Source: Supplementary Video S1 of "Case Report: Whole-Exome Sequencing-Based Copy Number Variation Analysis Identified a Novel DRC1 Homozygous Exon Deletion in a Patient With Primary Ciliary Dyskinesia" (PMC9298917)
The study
The authors examine a 19-year-old man with long-standing airway symptoms and suspected primary ciliary dyskinesia (PCD), a disease of motile cilia. They look for a genetic cause and examine his nasal cilia and sperm.

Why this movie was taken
It is the patient's high-speed video microscopy analysis, a standard test in PCD work-up. A nasal brush biopsy was imaged on an upright Olympus BX53 microscope with an sCMOS camera. It is a single greyscale transmitted-light view of ciliated nasal epithelium, with no fluorescent marker or colour code. Frame rate, playback speed and scale are not given; there is no clock or scale bar. The file has 2000 frames.

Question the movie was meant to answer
How do the patient's nasal cilia move, in beat frequency and beat pattern, for comparison with a healthy control?

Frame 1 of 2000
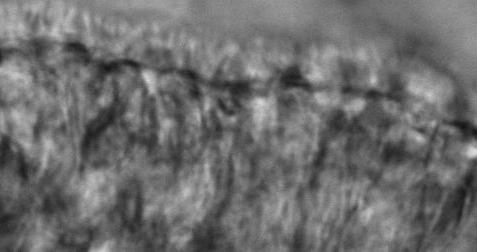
This is a strip of nasal lining seen edge-on, its tall columnar cells packed side by side beneath a dark, uneven apical border, where basal bodies anchor the cilia in the cortex. A fringe of fine, pale, roughly upright streaks projects from that border into the fluid along most of the edge. This patient's cells have therefore built cilia, which argues against a gross failure of ciliogenesis here, although unlabelled light cannot show whether the axonemes inside are complete.

In healthy airway, each multiciliated cell carries a couple of hundred 9+2 cilia. Dynein arms burn ATP to slide neighbouring doublets, while nexin links, radial spokes and the central pair turn sliding into a planar bend: a stiff power stroke, then a curled recovery stroke, typically around 10 per second or somewhat faster near body temperature. Neighbours beat in metachronal waves that carry mucus. Different axonemal defects can leave cilia immotile, stiff, slow or rotating, and some barely alter the beat. Sperm tails share much of this machinery, so they are examined too.

One frame gives the cilia's posture, not their motion. The fringe is soft-edged, which could mean beating or merely overlap and defocus, so frequency and pattern remain open.

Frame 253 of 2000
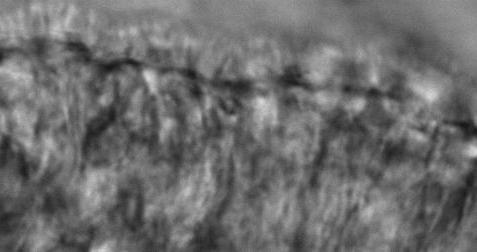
The cilia are beating, and the movement repeats. Counting distinct images, which come once every four frames, the comb-like cilia at one end return to similar tilts about every nine images and the next stretch about every ten: the same bright streak and dark gap between cilia reappear at frames 9, 49 and 89. The border and cell bodies stay almost fixed, so repeated bending by dynein explains this better than drift or refocusing. Complete immotility is unlikely here.

Two dark patches at the ciliary bases cycle faster, about every three images. They may beat faster, or several shafts may cross the same spot in each slower stroke. A rhythm faster than the image rate can resolve would also look like this.

On the comb cell, one straight, leaning streak keeps nearly the same tilt from frame 1 to 93 while its neighbours rock. It may be a stiff bundle, or cilia beating mostly toward and away from the viewer. Without the image rate, these rhythms cannot be given in beats per second.

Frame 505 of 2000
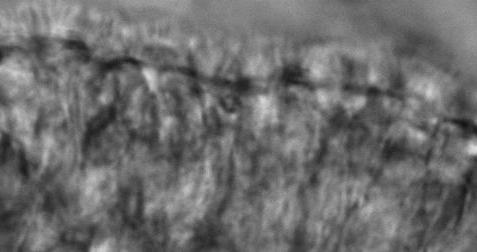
The cilia keep beating with no visible decline. The tuft beside the raised dark patch returns to a similar shape about every eleven images: near frames 281 to 285 it spreads into an arch that meets its neighbour, by 305 it is compact, and by 321 it arches again. Its base stays in the same place relative to the cells, as expected if basal bodies and their rootlets hold each cilium in the cortex while the shaft bends.

From about frame 300 the whole strip starts to creep toward its ciliated side, far too slowly to explain the beating. Stage drift or relaxation of the tissue could cause it.

The fringe stays mostly upright, and I see no moment when it lies flat together. That is compatible with a restricted bend, but strokes out of step with one another would look similar, and some cilia may be dragged passively by neighbours. The fluid above holds no trackable particles, so whether this motion propels mucus is unknown.

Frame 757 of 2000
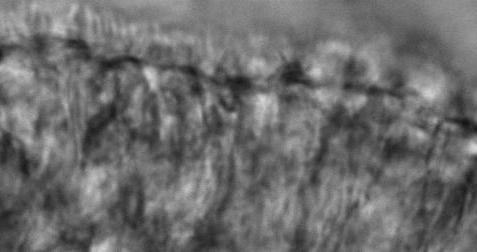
Neighbouring groups of cilia beat with different apparent rhythms. Beside the raised dark patch, the pale tuft still takes about eleven images to pass from compact to a broad arch and back. On that patch, fine dark lines, probably single cilia or small bundles, lean out and fade far more often, as at frames 717, 729 and 753. The lower patch before it gathers near frames 721, 733 and 745, again about every three images, and flattens in between.

A stroke carries several shafts past one another, so crowded cilia could darken the same spot more than once per beat. That could make the patches look three times faster than the tuft without dyneins cycling faster. A truly faster beat on those cells is the alternative, and uneven stiffness or passage through focus could add to the difference.

Along the comb, the cilia stand as separate, nearly parallel streaks. Steady movement shows the dyneins have ATP now but says little about the biopsy's lasting health.

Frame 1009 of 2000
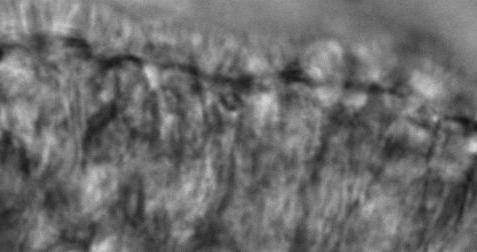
The cilia are still beating, with no sign of slowing. The stretch beside the comb now repeats especially clearly, about every ten images, which is what shafts bent by dynein and then returned by elastic recoil and opposing dyneins should do. The tuft beside the raised patch also goes on alternating between a broad arch and a rounded dome, about every eleven images, and fine leaning lines appear on the patch itself, clearly near frames 989 to 1001.

The comb's streaks look long and distinct at frame 1009, but they sharpen and blur with the beat and show no lasting gain in contrast. Cilia moving into line with the viewer or the focal plane would do this, so apparent length is a poor guide to amplitude.

From frame 953 to 1009 one straight comb streak keeps almost the same lean while the next one tilts, shortens and returns. This makes a stiff or restricted beat possible for that bundle. A stroke directed along the line of sight could look equally still, so planar and rotating strokes cannot be separated here.

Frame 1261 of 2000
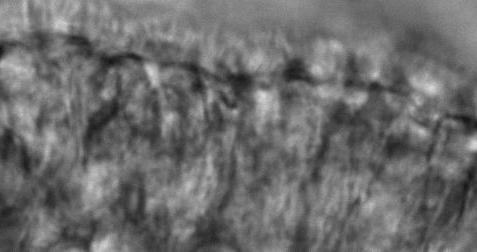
The cilia keep beating, and the movement includes their bases. The dark patch just before the raised one gathers into a compact knot, flattens into a band beneath fine leaning lines and gathers again about every three images, with knots at frames 1213, 1225, 1237, 1249 and 1261. A fixed bulge of cell apex should not do this alone, so tilting, overlapping lower shafts probably darken around fixed apical material.

The small looped structure just beneath the border moves with the same fast rhythm and a steady lag. It tends to look open when the patch gathers and more closed between knots, while the pale wedge between neighbouring cells stays put. Bending shafts may tug the cortex locally through their rootlets, which in multiciliated cells link the basal bodies to the surrounding actin. A steady lag would also result if those same cilia simply lie over the loop, so deformation of the cortex is not shown.

The parallel lines suggest that cilia within a bundle share a tilt, but they do not reveal the stroke's full shape.

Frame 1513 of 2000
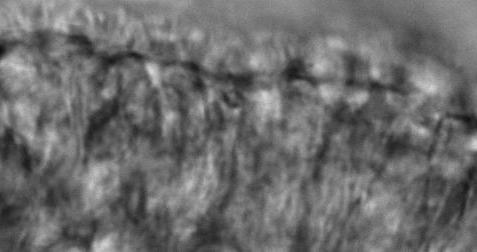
The cilia keep beating without a change in overall state, and two neighbouring groups show no steady timing relation. The lower dark patch gathers near frames 1469, 1481, 1493 and 1505 and flattens in between, while the raised patch also changes about every three images. Over this interval I find no constant lag between them, although the loop beneath the lower patch continues to follow that patch's fast rhythm.

In a regular metachronal wave, adjacent groups keep a steady lag. Its absence here is compatible with slightly different beat rates, weak hydrodynamic coupling or uneven strokes. These are overlapping outlines seen from the side, however, and the same outline can occur on the forward and return strokes, so this does not prove discoordination or disease.

Both patches keep a dark core in place, so fixed apical material probably lies beneath tilting shafts. The loop's repeated closing and reopening fits local tugging or overlying movement, and neither is favoured by timing alone.

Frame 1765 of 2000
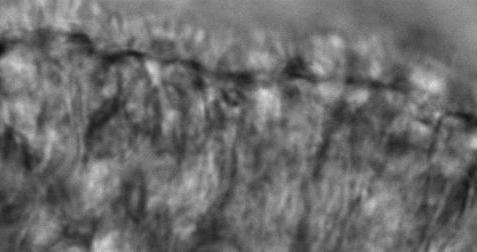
The cilia are still beating, and shafts and bases go through their cycle together. Above the lower dark patch, fine parallel lines lean out, as at frames 1721, 1737 and 1749. Between such moments the patch gathers again, clearly near 1741 to 1745, with the whole sequence taking about three images. The raised patch also rises, sharpens and spreads from image to image, while the tuft beside it keeps to its slower cycle of about eleven images.

The dark cores and the border keep their places through this, which fits shafts bending from bases held in the cortex. The returning lines show that a small bundle repeatedly adopts a shared tilt, probably through dynein-driven bending, though passage through focus could contribute.

The fast and slow rhythms persist side by side, so the difference between neighbouring groups is a stable property of these cells or of how we see them, and not a brief disturbance. Whether the stroke is abnormally shallow, stiff or rotating still cannot be read from this side view.

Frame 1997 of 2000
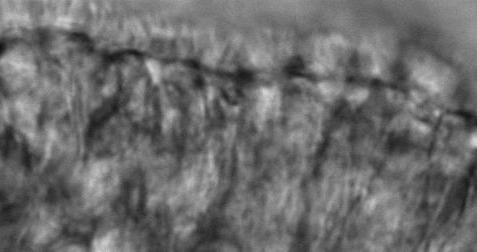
The cilia are still beating at the end, clearly also on the cell where the strip slopes away. Its pale tuft is compact near frames 1937 to 1941, broader at 1949 to 1957, compact again near 1973 to 1981 and broad at 1997, about one cycle every ten or eleven images. The bright spot just beneath it hardly moves, so shafts fanning out and regrouping above fixed bases explain this better than a shift of the whole cell. Movement through focus could contribute.

The fast patches keep their cycle of about three images, and the comb and its neighbouring stretch keep theirs of nine to ten. The amount of movement is much the same as at the start, so I see no fatigue of the dyneins.

These cells have built cilia that move in a sustained rhythm, which argues against complete immotility but does not exclude PCD. Loss of the linker protein CCDC65, for example, left nasal cilia beating at a normal or faster rate but stiffly and with a limited stroke (PMC3753302). Rhythm alone therefore cannot clear this patient.

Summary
Airway cells anchor cilia by basal bodies in the apical cortex. Axonemal dyneins use ATP to slide doublets, and linkages turn sliding into bends that, when coordinated, move mucus. In this patient's nasal strip, cilia are present at frame 1 and beat rhythmically to frame 1997 without fading; elapsed time is unknown. Most of the fringe repeats about every nine to eleven distinct images (roughly 36 to 44 frames). Two dark patches at the ciliary bases repeat about every three images. Changes such as comb cilia looking longer at frame 1009, or patches gathering and flattening at 1261 to 1997, are phases of these fast cycles and not lasting events. From about frame 300 the whole strip creeps toward its ciliated side and slightly sideways, in total by roughly a third of the fringe's height. The beating remains after this drift is removed.

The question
The movie answers it partly. The patient's cilia move, so complete immotility is unlikely in this strip. Their rhythm is measurable only per image, because the image rate is not given, and a beat faster than that rate could appear falsely slow. The control's clearest patch repeats about every nine images; that means a similar rate only if both were recorded at the same speed. Beat pattern differs in appearance. In the patient, moving detail makes up about a third to under half of the fringe's fine contrast, against about three quarters in the control, and one comb streak keeps its lean through repeated cycles. This suits a restricted or stiff stroke, but thicker tissue, poorer focus or a different beat plane could also produce it. Stiff, rotating and planar strokes cannot be separated. Residual movement does not exclude PCD: in other patients a limited, stiff stroke accompanies a normal or raised rate (PMC3753302).

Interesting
First, the apparent rhythm slows along the strip, from about 0.12 cycles per image at the comb end to 0.09 at the sloping end. Cells may differ in maturity, load or dynein activity, or viewing may differ. Confidence is moderate for the measured difference and low for its cause. Faster imaging from the side and from above, then staining the same cells for axonemal proteins, would test it.

Second, the loop below the border keeps a steady lag with the fast patch above it, while the neighbouring raised patch does not. Beating may tug the cortex through rootlets, or the same cilia may overlie the loop. Confidence is high for the linked timing and low for tugging. Motion tracking at several focal depths, with rootletin staining afterwards, could separate these.

Third, the fast patches may be several shafts crossing one spot during each slower stroke, since three of their cycles nearly fill one stroke of nearby cilia, or a truly faster beat. Confidence is low. Recording at several times the image rate and following single shafts would decide it.

